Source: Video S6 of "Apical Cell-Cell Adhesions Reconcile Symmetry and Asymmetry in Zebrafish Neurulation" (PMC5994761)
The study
The authors use antibody staining, electron microscopy, mutants, drug treatments and live imaging to ask where and when apical polarity proteins localize in neuroepithelial cells while the zebrafish neural tube forms, and what they do for adhesion between cells.

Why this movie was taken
It follows two of these proteins together in living embryos. The embryos are double transgenic, Tg(HSP70:N-Cad wt-GFP)pt137 / Tg(HSP70:ZO-1.1-mCherry)pt117b, with no mutation or drug treatment mentioned. Green is wild-type N-cadherin fused to GFP (an adhesion protein at cell membranes); red is ZO-1 fused to mCherry (a tight junction protein); overlap looks yellow. One merged panel shows hindbrain rhombomeres 5 and 6 between the 8-somite and 14-somite stages. Frames are 1 min apart; the printed clock runs from 00:00 to 299:00, read as min:s. The field is 105 x 105 µm. Imaging plane and embryo orientation are not stated.

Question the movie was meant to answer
How are N-cadherin and ZO-1 distributed in the cells over this period, does either distribution change, and how do the two signals relate to each other?

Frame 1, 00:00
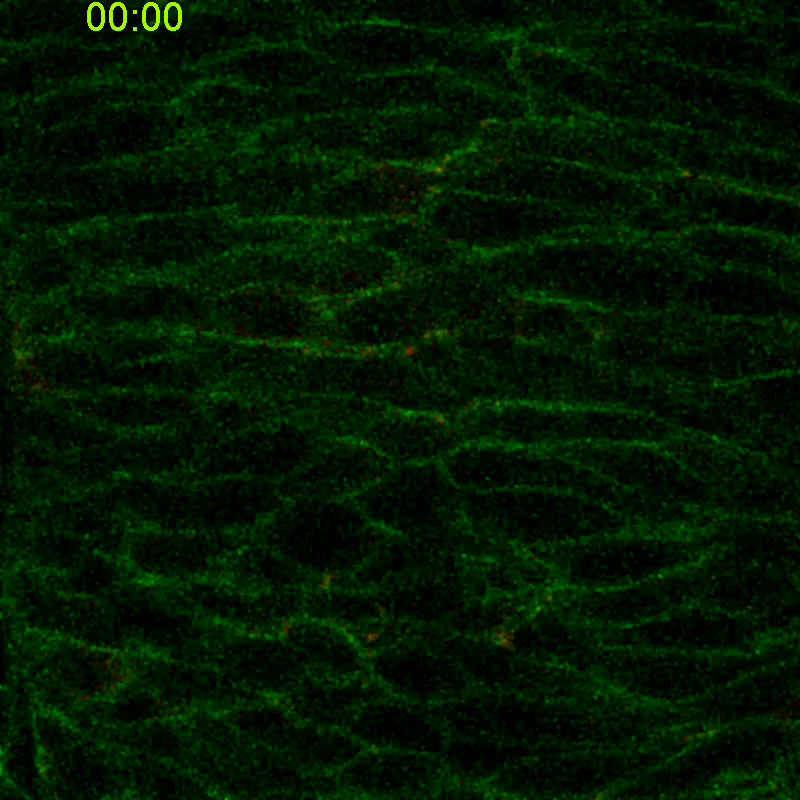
The hindbrain here is probably still a solid neural rod or keel, before a lumen exists. In zebrafish, neural plate cells converge on the midline, where left and right cells meet and interdigitate, and many divide across it so that daughters end up on both sides. The cells then build an apical surface at this shared midline, and the lumen later opens there. N-cadherin binds neighbours together through its extracellular domain and links to actin through catenins. ZO-1 is a cytoplasmic scaffold that couples junctional membrane proteins to actin. The movie asks whether these two proteins gather at the forming apical surface, and whether they do so together. Both fusions carry a heat-shock promoter, so brightness partly reflects induced expression.

At this stage N-cadherin outlines the cells along most of their length, with no strong enrichment at one end. The cells are long and thin and mostly lie parallel, probably along the mediolateral axis, and some central outlines meet or overlap as expected of interdigitating cells. ZO-1 is sparse: small puncta and short patches, many on N-cadherin-labelled contacts and more often in the central region, but not aligned. Neither protein yet marks a continuous midline, so an organized apical junctional belt is not evident in this plane.

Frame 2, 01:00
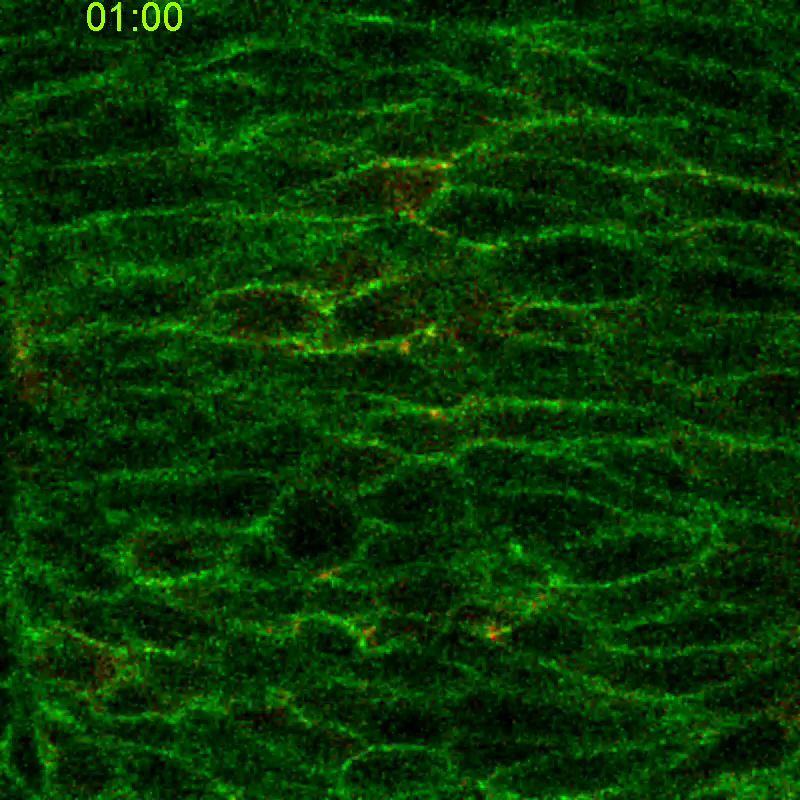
The neuroepithelial cells keep the same arrangement over this minute, and neither protein has visibly been redistributed. N-cadherin and ZO-1 both look brighter, but the rise spans the whole field, including cell interiors, within one minute. A change in focus or detection explains that better than new protein synthesis or recruitment.

The clearer signal shows that several ZO-1 puncta persist at nearly the same places on N-cadherin-labelled contacts, mostly in the central region. They are therefore probably real, small adhesion sites rather than noise, perhaps early junctional clusters that could later be gathered at the midline. ZO-1 also fills some cell bodies faintly, notably a wedge-shaped central cell with brighter ZO-1 along its edges, consistent with a cytoplasmic pool and uneven transgene expression.

One central cell now has a more distinctly round outline among its elongated neighbours. It may be rounding for division, but without a chromosome marker a changed optical section is equally possible.

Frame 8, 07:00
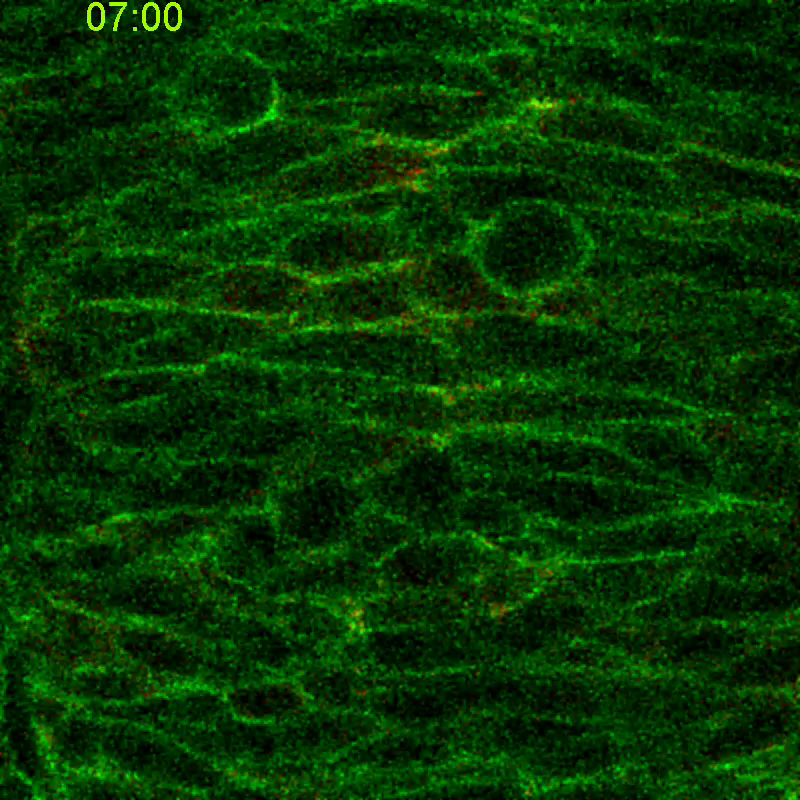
A neuroepithelial cell just to one side of the central region is rounding up, very probably to enter mitosis. At 01:00 it is still spindle-shaped; its long ends draw in over the next few minutes, and by 07:00 it is nearly circular, about 13–15 µm across, while its neighbours stay elongated. In other cells, mitotic rounding comes from cortical actomyosin tension and rising internal pressure. N-cadherin remains around the whole outline, so the cell probably keeps adhering to its neighbours as it changes shape. No division is visible yet. A second rounded cell, farther from the centre, also persists, with stronger N-cadherin along its centre-facing side by 07:00. The central round cell noted earlier has not divided and its outline has become less distinct, so its mitosis remains unproven.

ZO-1 shows no comparable change. It still lies in scattered patches on central N-cadherin contacts, including the edges of the wedge-shaped cell, without a continuous midline.

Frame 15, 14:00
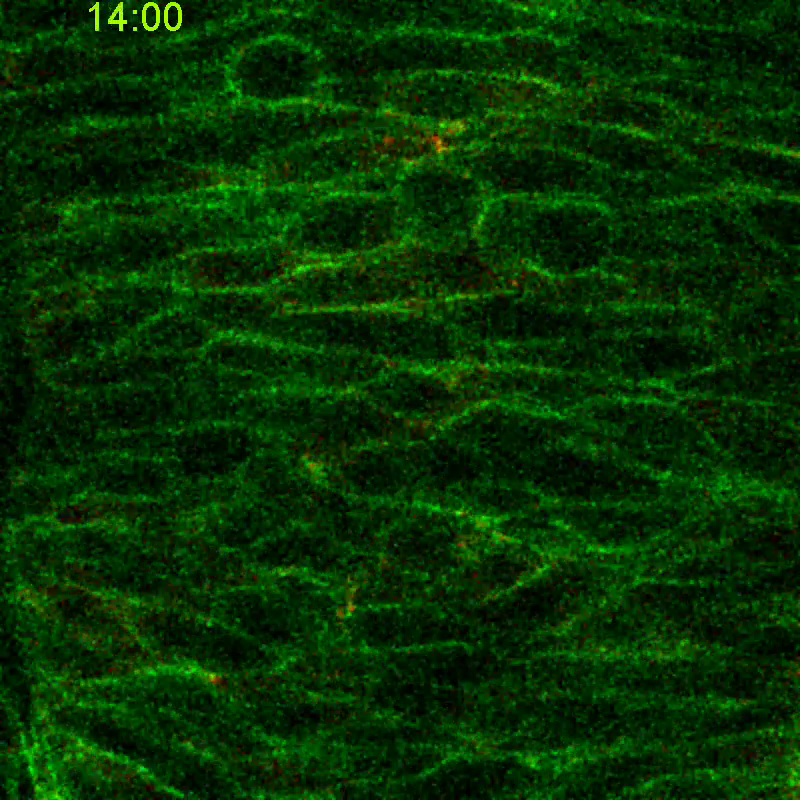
The neuroepithelial cell that had rounded up is now very probably in anaphase. It stays round until about 12:00, then stretches quickly along the presumed mediolateral axis, from about 14 to 17–18 µm long by 14:00, while narrowing across. That sequence fits mitosis, with the spindle probably lying along the elongation axis. In other zebrafish work, divisions in this orientation place one daughter on each side of the midline. No furrow or separated daughters are clear yet. N-cadherin still follows most of the cell's outline, while ZO-1 is not visibly enriched there.

The second rounded cell, farther from the centre, now has a complete N-cadherin outline and flattens slightly by 14:00; its brighter centre-facing side did not last. Beside the dividing cell, another rounded profile appears, perhaps also entering mitosis.

In the wedge-shaped cell, ZO-1 becomes a brighter, compact spot at the central tip, next to N-cadherin-labelled contact. This could be local clustering, but a focus shift is possible; elsewhere ZO-1 remains scattered.

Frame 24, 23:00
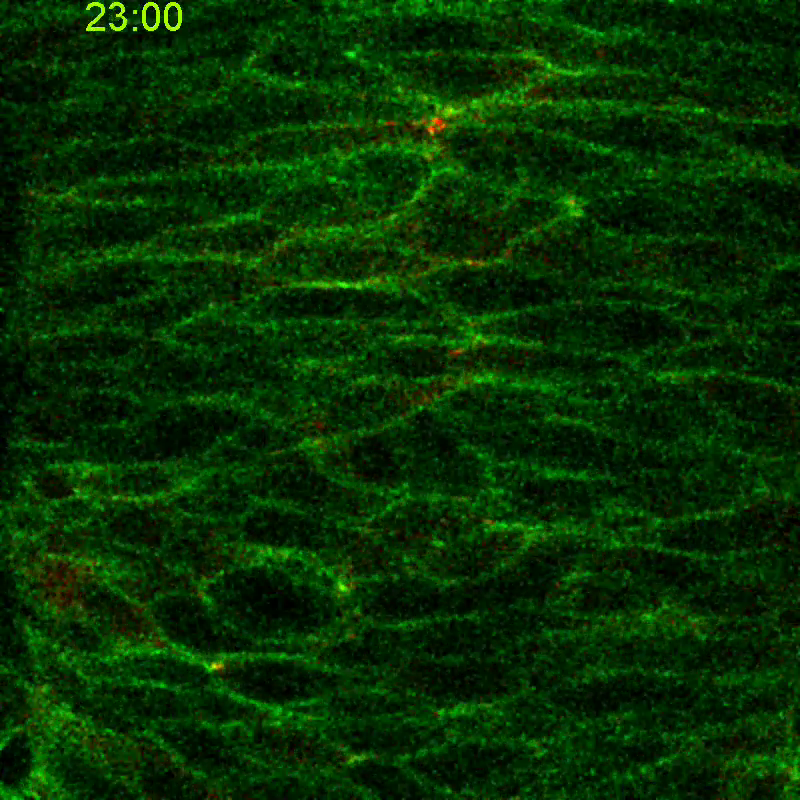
The rounded neuroepithelial cell divides, and its daughters begin to relax. At 15:00 its stretched outline holds two profiles end to end along the presumed mediolateral axis: a compact round cell about 10–11 µm across on the side away from the centre, and a smaller, fainter one, about 8 µm, on the central side. No furrow is caught, but both lie within the former outline, so they are very probably sisters. The central profile blurs within a minute, so its later path is uncertain. N-cadherin brightens where the outer cell faces it, and a small N-cadherin spot remains nearby at 23:00 after the round outline fades, perhaps their new contact. The upper rounded cell loses its round outline without visible daughters, so its division stays unproven. From about 20:00, another cell fills out into a broad oval, with an N-cadherin spot at its central end.

ZO-1 at the wedge-shaped cell's tip persists and condenses as N-cadherin-lined contacts converge there. This strengthens local junctional clustering over a focus shift. Other small spots also hold both proteins, but they remain separate, without a continuous midline.

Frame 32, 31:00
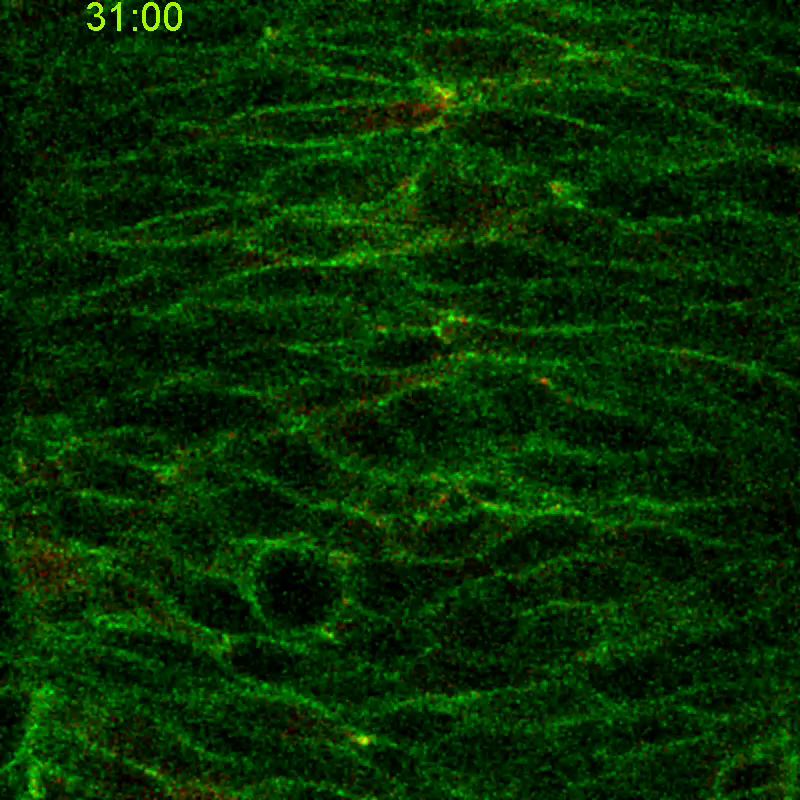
The neuroepithelial cells are adding small adhesion sites where their ends meet near the presumed midline. Around 26:00, N-cadherin strengthens on a short central contact running across the cells' long axes, and by 31:00 it forms a tiny cluster or ring with ZO-1 puncta on it. Lower in the central region, ZO-1 puncta become clearer along N-cadherin-lined contacts from about 27:00. These may be early apical junctions assembling piecemeal, but they are still separate and scattered across the central zone rather than joined into one line.

At the wedge-shaped cell's tip, ZO-1 loses its compact spot and looks more diffuse in the tapered end, while N-cadherin and ZO-1 overlap at the tip itself. The cluster is therefore less stable than the last note implied, though a focus shift could contribute.

The broad oval cell draws in its ends, from about 18 µm long to a circle about 11 µm across by 28:00, then holds that shape. This is probably mitotic rounding; no division is visible. N-cadherin still surrounds it, but its central spot weakens.

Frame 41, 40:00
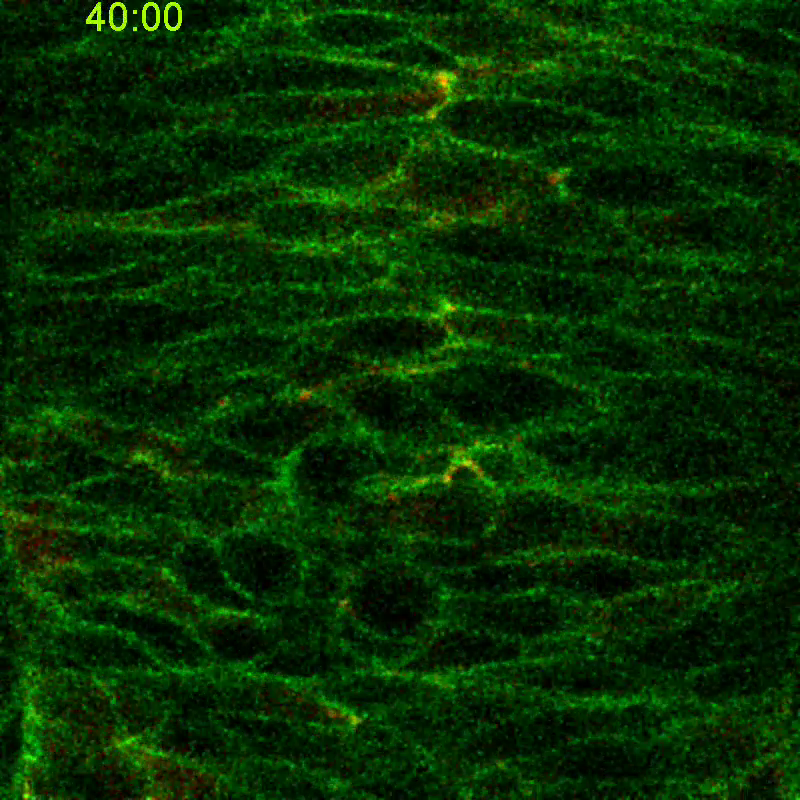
The neuroepithelial cells are now organizing their scattered adhesion sites into the first sign of a shared apical midline. Lower in the central zone, ZO-1 puncta join from about 37:00 into a short arch that brightens with N-cadherin by 40:00. The earlier tiny ring opens into a short contact crossing the cells' long axes, and the wedge-shaped cell's tip becomes a similar crossing segment. These three sites roughly line up, separated by gaps, so junctions are probably seeded locally and joined later. Local brightening favours clustering or contact growth over general transgene expression, and other double-labelled spots remain off this line.

The round mitotic cell loses its circular outline around 34:00. By 36:00 a smaller cell, about 10 µm across, sits in its place, and from 37:00 another round profile appears centrally. Division is likely, but the central profile grows almost as large as the mother, so it may be an unrelated rounding neighbour. A further cell rounds by 36:00, then keeps its strongest N-cadherin on the side away from the centre.

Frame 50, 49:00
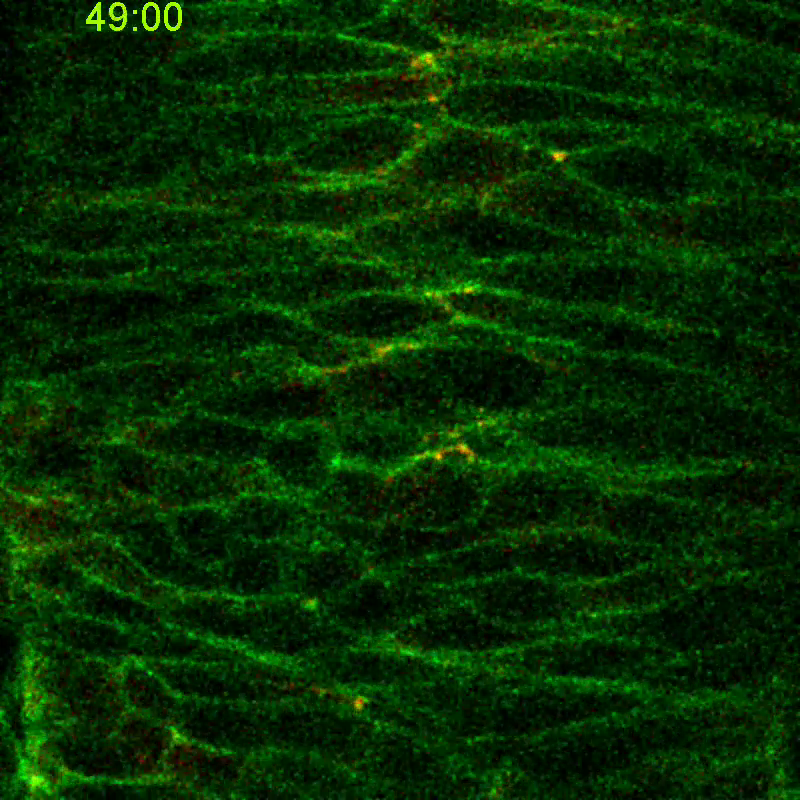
The neuroepithelial cells are stabilizing and extending the patchy apical junctions at their presumed midline, but have not joined them. All three aligned sites persist. At the wedge-shaped cell's tip, the short segment becomes by 49:00 a beaded chain about 9 µm long, crossing the cells' long axes, so junctions probably grow by adding clusters along a contact. The arch flattens and N-cadherin strengthens on the contact leading out from it. On the oblique contact between the lower two sites, the strongest ZO-1 shifts from the outer end toward the centre by 46:00; this could be sliding of clusters or fresh recruitment. Off the line, two other double-labelled spots become compact, so clustering does not require being at the midline.

Both large round cells lose their outlines by about 44:00–46:00, and smaller profiles, about 7–8 µm across, lie farther from the centre by 48:00. Division is plausible, though no furrow shows. One small cell has N-cadherin concentrated on its centre-facing side, resembling the earlier presumed division.

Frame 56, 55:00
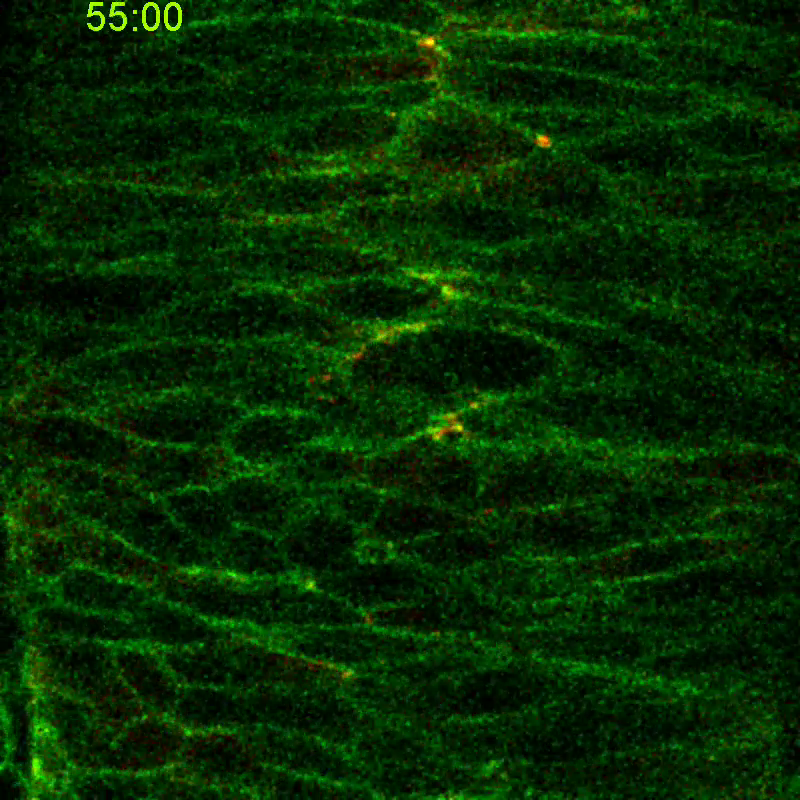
The neuroepithelial cells are still remodelling separate apical junctions rather than fusing them into one midline. At the lowest of the three aligned sites, the arch gathers into a compact, branched knot where N-cadherin and ZO-1 overlap, consistent with contraction or clustering along converging contacts. The double-labelled spot beside the wedge-shaped cell's chain stays compact and moves steadily about 2 µm toward it, so off-line clusters may be drawn toward the midline. The chain itself looks thinner and less beaded, with ZO-1 mostly at one end.

Between the lower two sites, a central cell broadens into an oval about 28 µm long. It may be starting to round for mitosis. The oblique contact bends around it and keeps its N-cadherin. Weaker ZO-1 puncta trail toward its outer end, but its brightest ZO-1 stays on the inner part, so the inward shift noted earlier is largely kept.

A small presumed daughter moves outward and enlarges, while its centre-facing N-cadherin spot spreads into a streak. A tiny N-cadherin ring also forms centrally, with little ZO-1.

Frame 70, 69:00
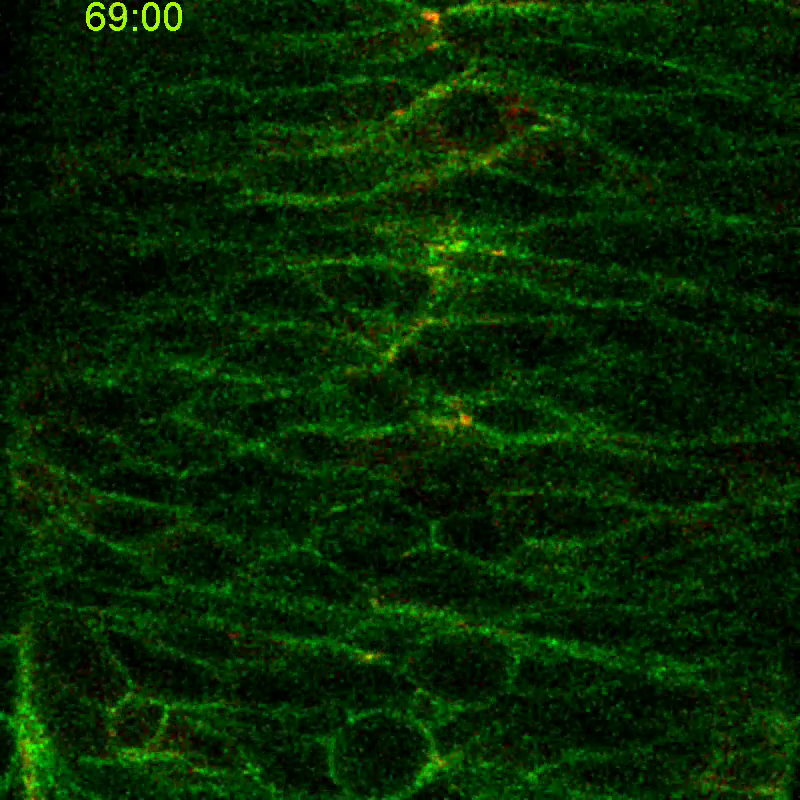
The neuroepithelial cells are beginning to link neighbouring apical contacts at the presumed midline. By 69:00 the middle aligned site has extended across the cells' long axes and nearly meets the oblique contact, which has steepened, giving a patchy N-cadherin line about 15 µm long. ZO-1 remains discontinuous on it, so N-cadherin contact does not guarantee equal ZO-1 accumulation. The lowest knot flattens by 60:00–62:00, splits into beads, then recompacts into a ZO-1-rich spot, so junctions are remodelled as they persist.

The off-line spot near the upper chain loses its N-cadherin by about 63:00. ZO-1 gathers again at that cell's tapered end at 64:00–68:00 and then loosens, so the two proteins can part company and clusters can re-form; being drawn to the midline is therefore not its clear fate. Another off-line spot, lower down, stays compact and shifts about 3 µm centrally.

Two lower central cells become round, 12–14 µm across, by 67:00, probably entering mitosis. The larger keeps N-cadherin all around, strongest on its centre-facing side, with some ZO-1 there. The 28 µm oval never rounds, so its suggested mitotic entry is unsupported.

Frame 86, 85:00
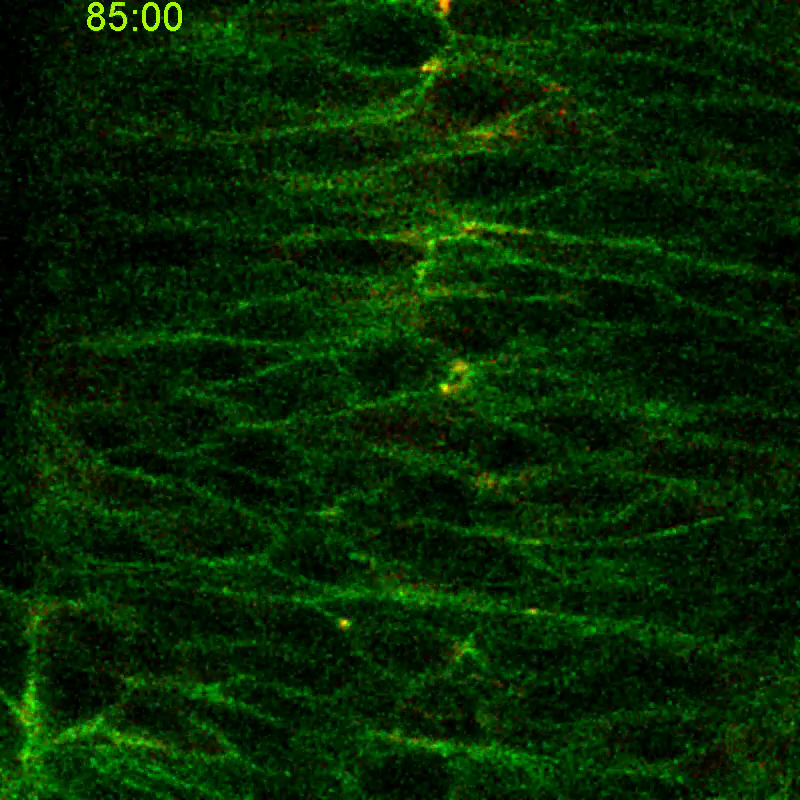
The neuroepithelial cells are reorienting and adding junctions at the presumed midline, while divisions seem to seed new ones. At the upper end, a faint double-labelled spot at a cell's tip shifts inward and brightens by 77:00, and N-cadherin then joins it to the chain above. The lowest knot breaks into beads and becomes, by 80:00–85:00, a short double-labelled segment crossing the cells' long axes. A weak ZO-1 patch appears below it. Linking is reversible, though: the middle line straightens until about 82:00, then its lower part fades, perhaps partly through focus.

The larger round cell very probably divides by 74:00, when two round profiles, about 8–10 µm across, lie side by side along the presumed mediolateral axis. Its neighbour widens to about 15 µm, and at 75:00 an N-cadherin-lined fold cuts into it, leaving one profile about 10 µm across beside a fainter sister. ZO-1 and N-cadherin gather on the face between them from 75:00, forming a small branched focus by 85:00. In other zebrafish work the apical protein Pard3 gathers at the cleavage furrow and is inherited at the inner ends of both daughters (PMC2791883); this junction may start the same way.

The lower off-line spot drifts about 2 µm farther inward until 76:00, then moves about 5 µm outward, so its central shift was not sustained.

